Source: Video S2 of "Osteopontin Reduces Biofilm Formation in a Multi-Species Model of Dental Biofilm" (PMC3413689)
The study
The authors grow a five-species laboratory model of dental biofilm (Streptococcus oralis, Actinomyces naeslundii, S. mitis, S. downei and S. sanguinis) in flow cells at 35°C, in diluted broth with or without bovine milk osteopontin (OPN), a phosphorylated whey protein, and examine the biofilms by staining and confocal microscopy.

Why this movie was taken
It is the OPN-treated half of a pair; the companion movie shows a biofilm grown without OPN. This biofilm grew with 26.5 µmol/L OPN in the medium (about 30 h in total) and was then stained with SYTO9, a green nucleic acid stain that labels the bacteria; it does not tell species apart. One field of view in a single confocal plane, 20 µm from the biofilm-substratum interface (optical slice 1.6 µm), was imaged repeatedly for 1000 s. The file has 500 frames, so about 2 s per frame if evenly spaced (interval not stated). Single panel, field 143 × 143 µm; the black side bars are padding. No clock or scale bar is visible in the frames supplied.

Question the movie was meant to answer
How do the bacteria and the biofilm at this height behave over time when the biofilm was grown with OPN?

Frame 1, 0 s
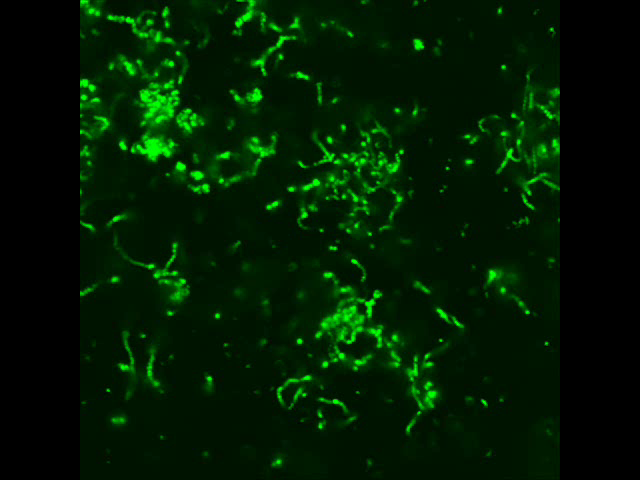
Five oral species build this biofilm: four streptococci, which divide into chains of cocci, and *Actinomyces naeslundii*, a rod-shaped to filamentous early colonizer. In dental biofilms generally, such bacteria attach through surface adhesins, bind one another and secrete matrix, so growing cells become locked into a cohesive mass. These species have no flagella, so any movement should come from thermal jostling, fluid flow or detachment rather than swimming. In adhesion tests osteopontin binds the cell surface and lowers attachment of *A. naeslundii*, *S. mitis* and *S. oralis* to saliva-coated surfaces, without blocking the surface sugars tested (PMC5646589); it may weaken cell-to-cell cohesion too, which is a guess. Following one plane 20 µm above the substratum tests how firmly the cells are held.

At the start, the bacteria at this height form a sparse, open community. SYTO9 shows compact cell clusters, a looser tangle of chains near the center, and many short chains, pairs and single cells with wide gaps around them. The curved chains resemble streptococcal growth, although the stain cannot identify species. The gaps may hold fluid or unstained matrix, and apparently isolated cells may connect to others outside this 1.6 µm slice. The openness fits weak cohesion, but one frame cannot show whether cells are anchored or mobile, nor attribute the structure to OPN without the control.

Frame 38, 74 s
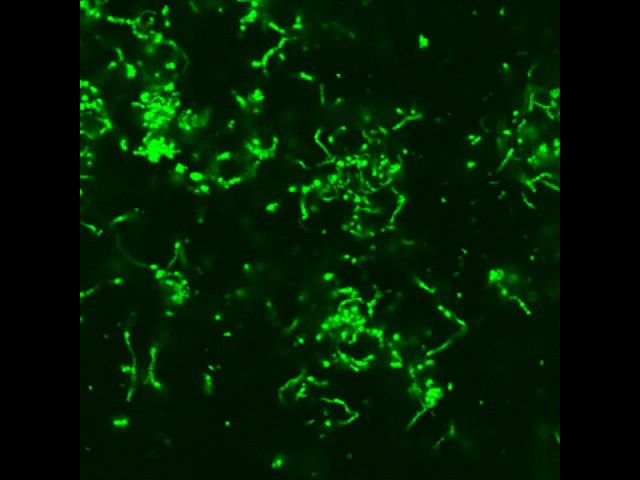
The community separates into a held framework and a mobile fraction. The larger clusters and many long chains keep their places and shapes, so they are probably anchored to one another or to biofilm below. Many single cells and pairs instead vanish or appear at new sites between 50 and 74 s, as expected if they are unattached and jostled by Brownian motion or weak flow. The apparent stillness up to 36 s is probably a repeated image, since even the smallest cells show no jitter.

Some chains seem only partly held. A curved chain above the lower central cluster leaves the plane, another appears beside the central tangle, and a segmented chain at lower right now shows as one long bent strand. Tethered chains pivoting through the thin slice would do this, though a slight focus shift could contribute. No large cluster breaks away. Weak cell-to-cell adhesion with OPN would fit, but needs the control.

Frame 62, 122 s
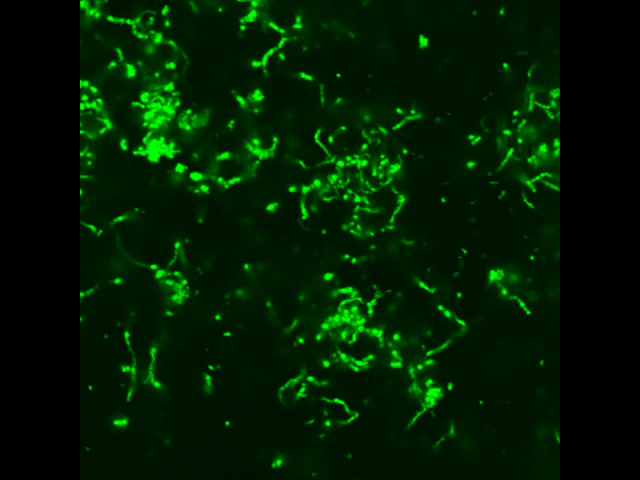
The bacteria show no measurable change over these 48 s: clusters, tethered chains and even the smallest free-looking cells keep the same positions, focus and SYTO9 brightness. That cannot be read as the community becoming firmly held. A loose coccus about 1 µm across in fluid should diffuse several micrometres in this time, and the cells that had just been replaced by others would have to stop all at once. More likely, one confocal scan is being repeated, as in the opening stretch.

This qualifies the earlier note: the turnover of single cells and shifting of chains between 50 and 74 s was probably a jump between two widely spaced scans, so it shows that some cells are displaced but not how fast, nor whether by Brownian motion, flow or detachment. The split into a held framework and a mobile fraction still stands, but this interval neither strengthens nor weakens it, or the idea of weak cohesion with OPN.

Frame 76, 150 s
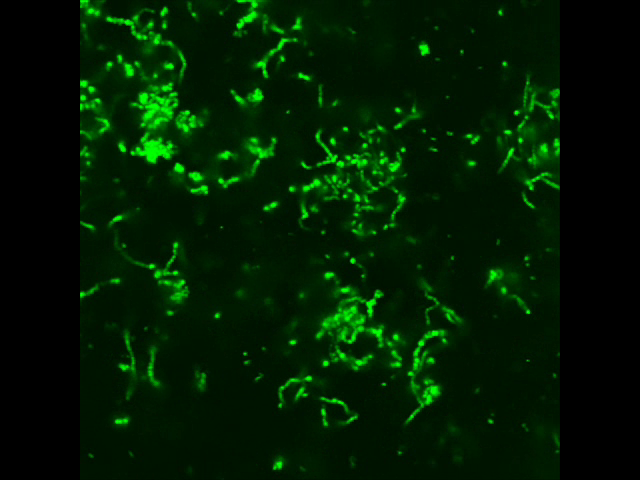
The framework holds while its loosely tethered strands swing, which is what patchy cell-to-cell attachment would produce. By 150 s the long bent strand beside the small cluster at lower right has lost its lower arm from the plane, although its upper part and bend stay in place. The beaded chain next to it, only a short stub at 126 s, now arches up about 15 µm from the same base, and a thin forked chain lies above it. Probably the lower arm swung out of the slice while the beaded chain and the forked one swung in, so these are separate chains rather than one that folded. Focus drift alone is unlikely, because the neighbouring central clusters and the folded chain below them keep their shapes.

Loose single cells and pairs turn over twice, by 126 s and again by 150 s. They look frozen in between, probably a repeated scan, so neither speed nor driving force can be read. That the same framework survives each replacement of small cells strengthens the held-versus-mobile split. No large cluster detaches, and linking the looseness to OPN still needs the control.

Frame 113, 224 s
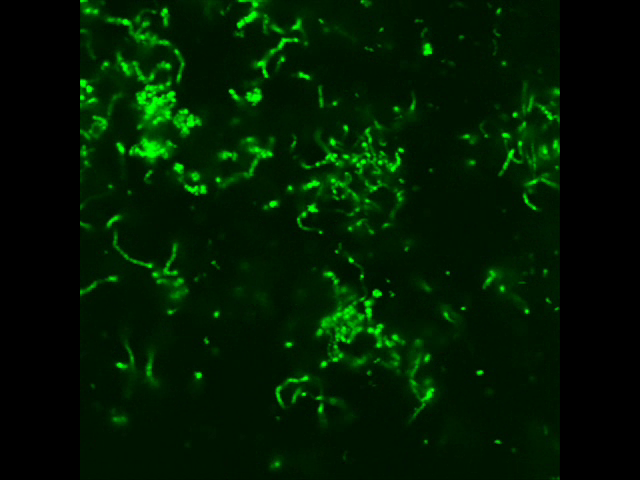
The biofilm's clusters hold their lateral positions, while attached chains move through the imaged plane and loose cells keep being replaced. The arching chain at the small lower-right cluster loses its upper end in two steps, by 200 s and again by 224 s, while its base stays put. The forked chain above it shrinks to a blurred remnant, and the folded chain beneath the lower central cluster partly fades. Elsewhere chains come into view: the arc at left becomes continuous, and a hooked chain sharpens below the central tangle.

Because losses and gains occur across the whole field with little sideways displacement, and the total SYTO9 signal in the plane falls at the same time, a slight rise, sag or tilt of the biofilm, or focus drift, probably accounts for much of this step, with bending of tethered chains added to it. Small free-looking cells are replaced far more completely: about one in ten or fewer has a cell in the same place in the next scan. That still supports a mobile fraction; none of the larger clusters is seen breaking away.

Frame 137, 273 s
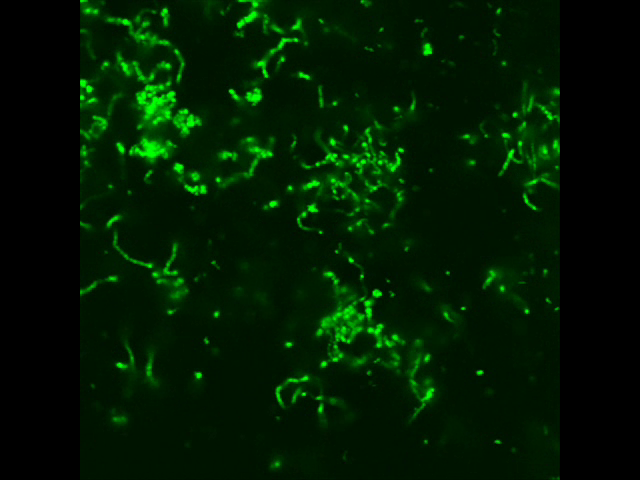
The bacteria show no resolvable change over these 49 s. The clusters, the shortened chain at the lower right cluster, the hooked chain below the central tangle and even isolated cocci and pairs in the open gaps keep the same positions, focus and SYTO9 brightness.

Genuinely suspended cells about 1 µm across could not stay this still in fluid, and the small cells around them had just been replaced by 224 s. The likeliest reading is again a repeated scan, not a biofilm that has stiffened or cells that have re-attached. This interval therefore says nothing new about adhesion, about whether the chains bent or the biofilm shifted in height by 224 s, or about OPN.

It does reinforce one limit: displacements can be compared only between widely spaced snapshots, so a cell that seems to vanish may have drifted, left the plane or detached, and its path is lost. The held framework with a mobile fraction remains the best description.

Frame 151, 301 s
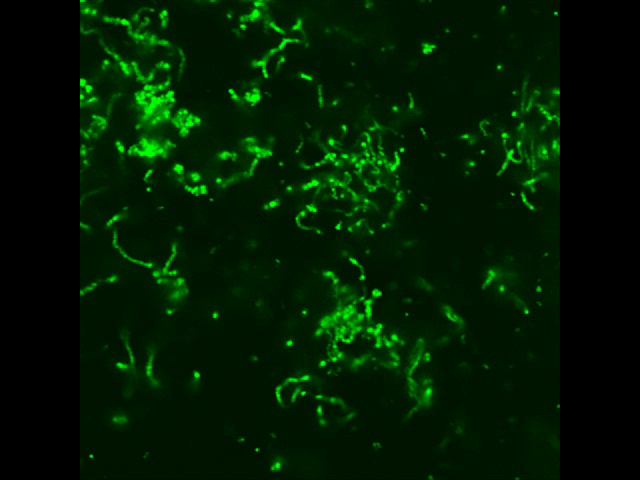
The biofilm keeps its cluster framework while its attached chains pass in and out of the plane, and the small cells between clusters split into two kinds. The bacteria change in two steps, by 277 s and by 301 s, and look frozen in between, again probably one repeated scan.

The slender chain above the lower central cluster becomes continuous by 277 s, and the folded chain below that cluster shows more of its length over both steps, while part of the lower-right cluster blurs. At upper left, one chain comes into view as the arc beside it fades. Opposite changes in neighbouring chains do not tell bending from a small shift in height: chains lying at different heights would enter and leave a 1.6 µm slice in turn even if the whole biofilm moved together. Both remain possible.

Most loose cells are replaced, including a bright pair right of the lower-right cluster; only about one small isolated cell in eight has a match in place at each step. A few isolated-looking cells do persist almost in place through both steps, so they are probably tethered out of plane. No large cluster detaches.

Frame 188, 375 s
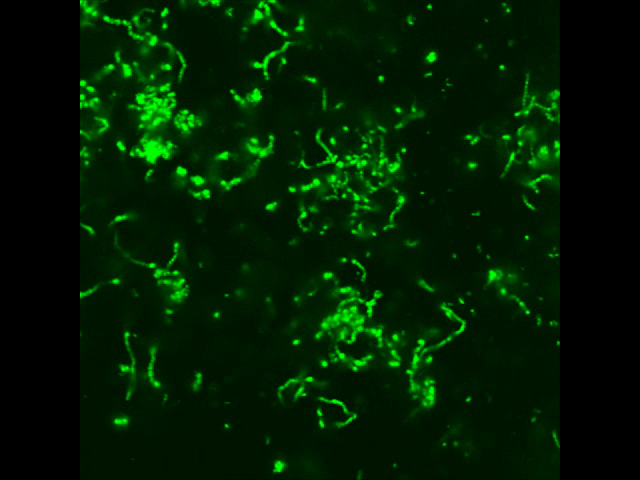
The bacterial clusters stay anchored while their attached chains move in and out of the imaged plane, now apparently reversibly. In two steps, by 351 s and by 375 s, the long bent chain regains its full length above the small lower-right cluster. It is probably the strand whose lower arm was lost by 150 s, because the upper end and bend lie almost where they did at 150 and 200 s. It therefore left the slice and came back without detaching. The beaded chain that arched at 150 s is again a short stub beside it.

The folded chain below the lower central cluster also becomes one continuous bend, and two chains at lower left sharpen, while the middle of the left arc fades and the tip of the hooked chain below the central tangle is lost. So many chains changing together, as the total SYTO9 signal in the plane rises again, points to a small change in biofilm height or focus as a main contributor beside bending.

Loose cells are again replaced in the gaps, yet an isolated bright cell below the left arc persists, probably tethered. No large cluster breaks away.

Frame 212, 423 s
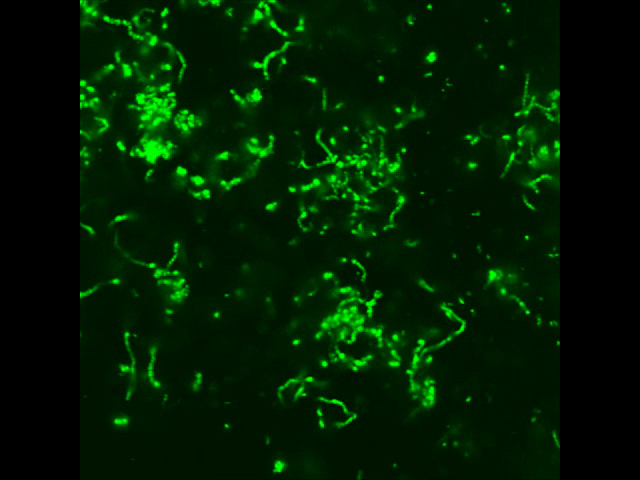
The bacteria show no resolvable change over these 48 s. The clusters, the long bent chain above the small lower-right cluster, the left arc with its faint middle, and even isolated cocci and pairs in the gaps keep the same positions, focus and SYTO9 brightness. Tethered cells could hold roughly in place, but truly loose ones could not, so this is again probably one repeated scan.

The timing now supports that reading. Since about 75 s, the community has seemed to change in two steps roughly 25 s apart, then pause for about 50 s, over and over. Cells driven by thermal jostling or flow would not all stop and restart together on such a schedule, so the rhythm most likely belongs to the recording. The pauses should not be taken as the biofilm stiffening, nor the steps as bursts of motion or release. The anchored framework with flexing chains and some exchanging cells stands unchanged.

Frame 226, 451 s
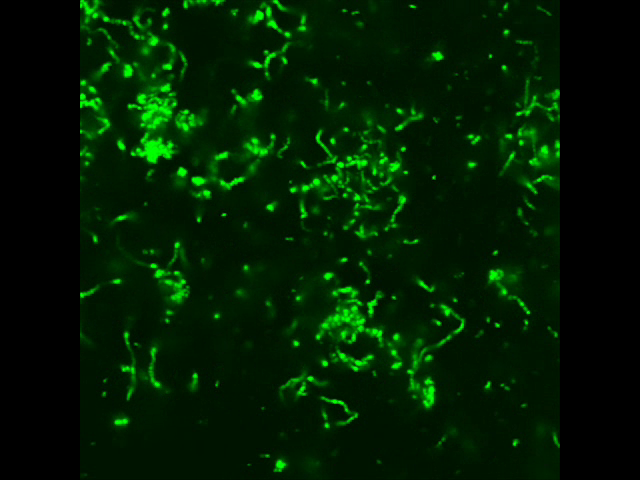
The biofilm's held framework stays put while a short, poorly restrained chain moves sideways, so attachment appears to differ from strand to strand. The chain just above the lower central cluster lies several micrometres away and reshaped by 427 s, then a thinner, curved chain is back near the original site by 451 s. If it is one chain, it is probably swinging on a tether, driven by thermal motion or weak flow, though a second chain could have drifted in.

Over both steps the long bent chain beside it barely moves, which suggests firmer or multiple attachments and argues against focus drift as the cause here. Drift or tilt may still help explain the further fading of the left arc and the sharpening of the strand at the upper right of the central tangle.

Loose cells are replaced again, and more small cells lie in the right-hand gaps by 451 s. They could have drifted in or been released elsewhere; no large cluster is seen breaking away.

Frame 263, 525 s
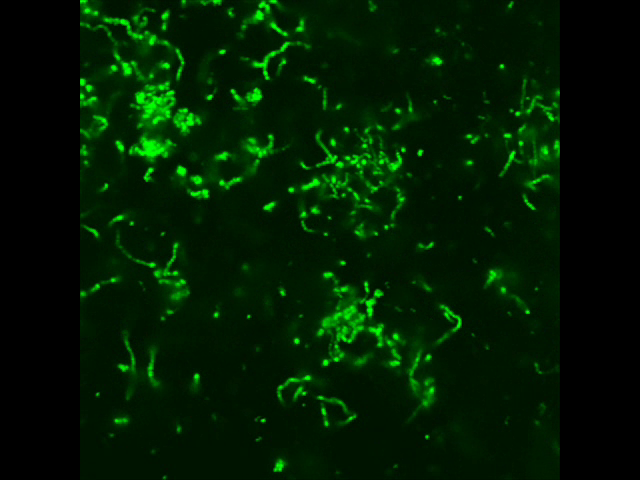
The biofilm's chains keep passing through the imaged plane while its clusters stay anchored. After another probable repeated scan up to 489 s, a curved chain over 10 µm long is present by 501 s in the gap between the upper-left clusters and the upper central chains, where none was visible before. By 525 s it has become a faint haze with a few sharp cells near its former ends. It probably bowed or tilted out of the slice, either on a tether or while drifting past; the remnant does not show that it broke. The short chain above the lower central cluster also keeps only its lower stub in plane.

The long bent chain above the small lower-right cluster loses the link between its lower arm and the stem below, though bend and stem persist. The left arc meanwhile becomes continuous again, and the forked strand beside the central tangle fades. The same gains and losses came together between 150 and 224 s, so a shared shift in height or focus probably contributes to them; unlike these, the visiting curved chain has no earlier counterpart and looks like independent motion. Loose cells are replaced again, but no large cluster detaches.

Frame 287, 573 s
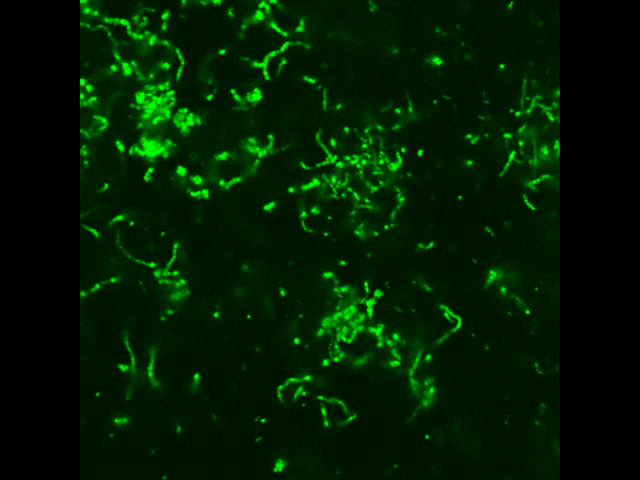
The bacteria show no resolvable change over these 48 s. The central tangle, the gapped bent chain above the small lower-right cluster, the continuous left arc and even isolated cocci and pairs in the open gaps keep the same positions, focus and SYTO9 brightness. The faint haze left where the curved chain stood at 501 s is also unchanged, so whether that chain is still tethered or has drifted off stays open.

Free cells about 1 µm across could not hold still this long in fluid, and the pause falls where the recording's rhythm of two steps and a rest predicts, so this is again probably one repeated scan. It does not show that the biofilm has stiffened or that loose cells have attached, and it adds nothing about OPN. The anchored framework, with flexing chains and some exchanging cells, remains the working picture.

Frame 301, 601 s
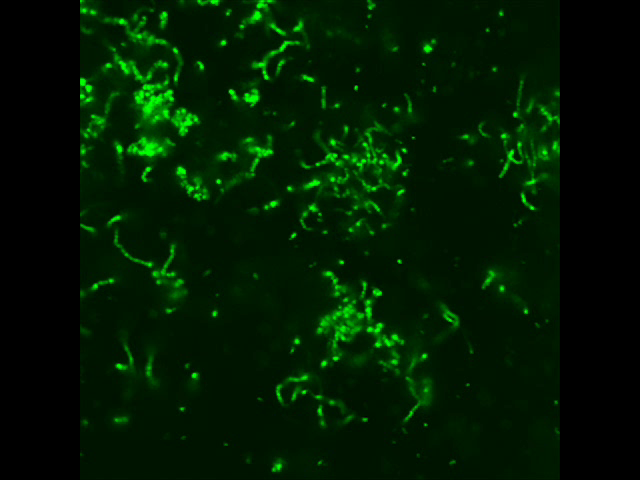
The clusters stay anchored while the bacteria around them shift in the usual two steps, by 577 s and by 601 s, probably two new scans. At the first, the haze left by the curved chain seen at 501 s is gone, so that chain has moved further out of the slice or drifted off, and many loose cells have been replaced.

The second step changes more of the attached community. Below the upper-left clusters, three small cell groups become one granular clump of cocci as the neighbouring chain blurs, suggesting the groups were linked just outside the plane. The long bent chain keeps its doubled bend but loses most of its lower arm, while a strand below the nearby cluster sharpens. These mixed gains and losses fit flexing tethers plus a slight tilt or height change.

The isolated bright cell below the left arc again persists, supporting a hidden tether. No large cluster breaks away.

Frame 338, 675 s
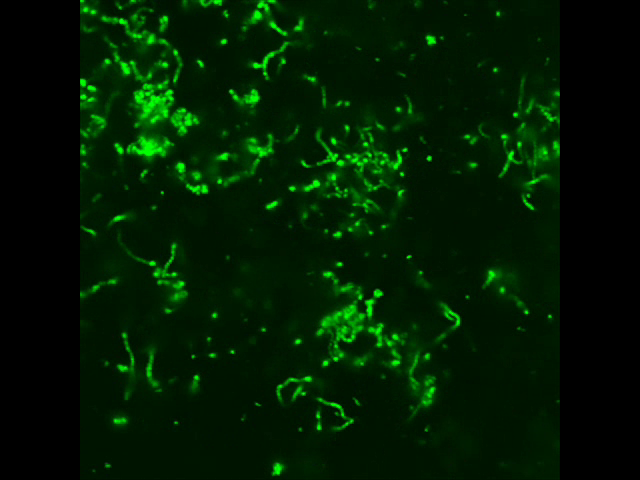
The bacterial clusters hold their places, and their chains now repeat an earlier pattern, which points to a shared shift in height. By 675 s the long bent chain regains much of its lower arm, the folded chain becomes continuous and the two lower-left chains sharpen, while the left arc fades and the hooked chain below the central tangle is nearly lost. The same combination appeared by 375 s, and much of its opposite by 224 s. Independently bending tethers would rarely change together like this. The whole field also slides sideways together by a fraction of a micrometre, and the total SYTO9 signal in the plane rises, as at 375 s. Probably the biofilm, or the focus, moves slightly up and down, taking some chains out of the slice as it brings others in.

Loose material still exchanges separately. A curved chain near the lower edge is present by 651 s and gone by 675 s, and new single cells appear in the lower-left gaps. The isolated bright cell below the left arc persists, and no large cluster detaches.

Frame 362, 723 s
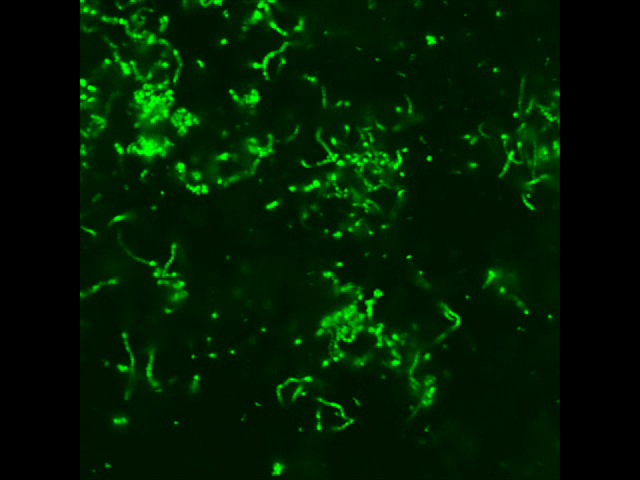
The bacteria show no resolvable change over these 48 s. The clusters, the long bent chain with its regained lower arm, the two lower-left chains and the faded left arc keep the same positions, focus and SYTO9 brightness. So do the small cells newly arrived in the lower-left gaps, which is the telling part: cells that had only just appeared there could not all have become immobile at once unless they had settled onto hidden attachments together. The pause again falls where the recording's rhythm predicts, so this is probably one repeated scan, not re-attachment or a stiffer biofilm.

The interval therefore cannot test the shared shift in height inferred at 675 s. If that idea is right, later scans should bring the left arc and hooked chain back as the long bent and folded chains fade. The anchored framework, with some exchanging cells, remains the working picture.

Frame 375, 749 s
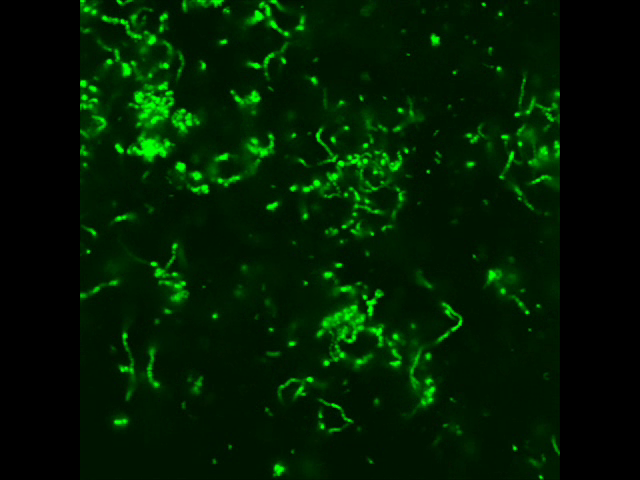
The biofilm keeps moving through the imaged plane in the direction it had taken by 675 s, while its clusters stay anchored. By 727 s a curved strand at the central tangle's lower right becomes continuous and branches below it sharpen, as the left arc fades further and the long bent and folded chains stay in plane.

The return of the left arc and hooked chain that I predicted has not come, but this does not count against a shared height shift: after 375 s the same stage led first to a scan, by 427 s, with the tangle's lower-right strand continuous, the arc faint and the long bent chain still in plane. The turn is probably still ahead. Two changes do not fit that earlier stage and look local: a looped chain within the tangle, and a segmented chain at the far right that has lengthened.

Loose cells are replaced again: several leave the lower-left gaps, while others appear right of the tangle and near the lower-right edge. The bright cell below the left arc persists, supporting a hidden tether. Everything then looks frozen to 749 s, probably one repeated scan, and no large cluster detaches.

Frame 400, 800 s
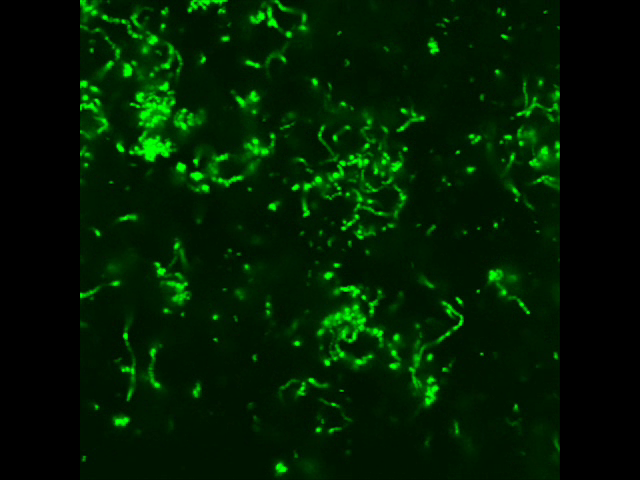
The biofilm's clusters and tangle core stay anchored while neighbouring chains come into and leave the imaged plane, again in two steps, by 758 s and by 784 s, probably two new scans. The forked strand at the upper right of the central tangle sharpens over both, as it had by 451 s, and the left arc disappears. At the second, the long bent chain joins up with the strand rising from the small lower-right cluster, while the folded chain nearby thins and breaks up in the plane.

Those two gained together by 375 and 675 s and now diverge. That is still compatible with one shared height shift, which would carry a chain lying at one height out of the slice while a neighbour at another height stays in it; tilt or local bending could add to it.

Loose cells also exchange. A small cell group below and left of the tangle appears by 758 s and is gone by 784 s, when a scatter of single cells and pairs fills the gap beneath the tangle. They may have been shed from it or drifted in; their paths are unseen. The bright cell below the left arc persists, and no large cluster detaches.

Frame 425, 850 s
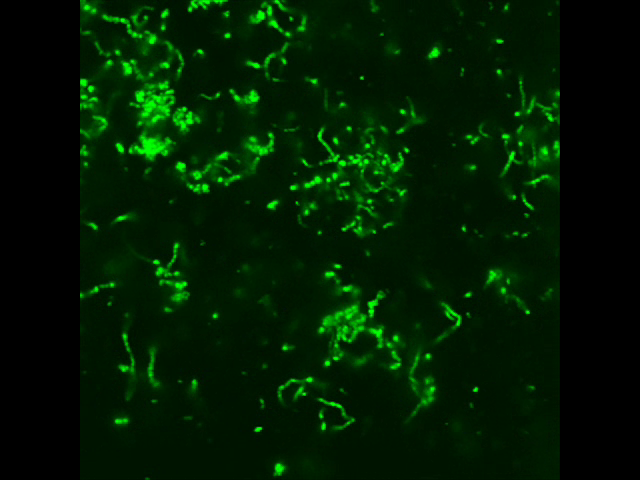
The biofilm's clusters stay anchored while the plane begins to pass back over its chains, in two steps by 808 s and 826 s, with a probable repeated scan to 850 s. The folded chain below the lower central cluster brightens again and closes into a triangle-like outline, then opens at one corner; the long bent chain loses its link to the strand above the small lower-right cluster but keeps its doubled bend. The forked strand and the lower-right curved strand of the central tangle fade by 826 s although the tangle's core remains, and a faint trace of the left arc returns.

These changes undo those of 727 to 784 s together and in the sense expected if a shared height or focus shift had turned around. The same turn was seen between 451 and 525 s. The corner of the folded chain that closes for one scan is better explained by local flexing.

The scatter beneath the tangle is rearranged, then mostly gone, so those cells were probably not firmly attached, though whether they drifted sideways or left the slice is unseen. The bright cell below the left arc persists, and no large cluster detaches.

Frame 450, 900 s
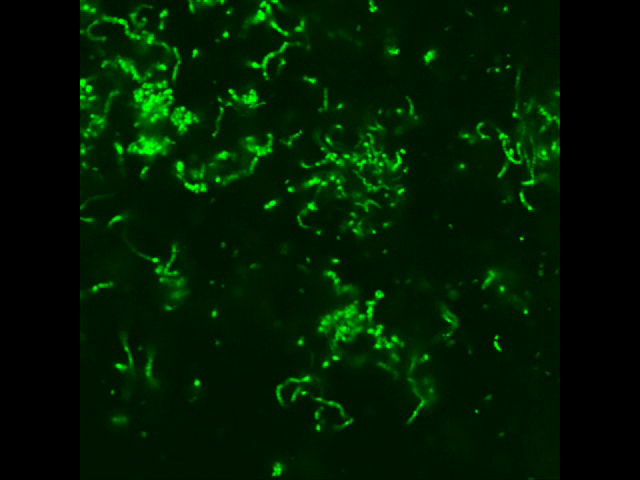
The biofilm's clusters stay anchored while several chains reverse their 675 s pattern together, so a shared tilt or height shift looks like a real contributor. In two steps, by 858 s and by 884 s, the long bent chain loses its lower arm and the two lower-left chains blur, while the hooked chain below the central tangle returns, much as I predicted at 723 s. A hooked chain at the far right also sharpens, as it did at 277 and 601 s, so it belongs to the same shared change. The left arc comes back only as a faint line, far dimmer than at 277 or 601 s, so it has probably bent or sunk further from the plane; slow focus drift is another possibility.

A strand hanging beside a small cluster at upper center enters the plane independently, with no counterpart in the earlier cycles.

Loose cells are replaced at both steps, and a bright short chain appears right of the long bent chain by 884 s, its origin unseen. The bright cell below the left arc persists. The stillness to 900 s is probably one repeated scan; no large cluster detaches.

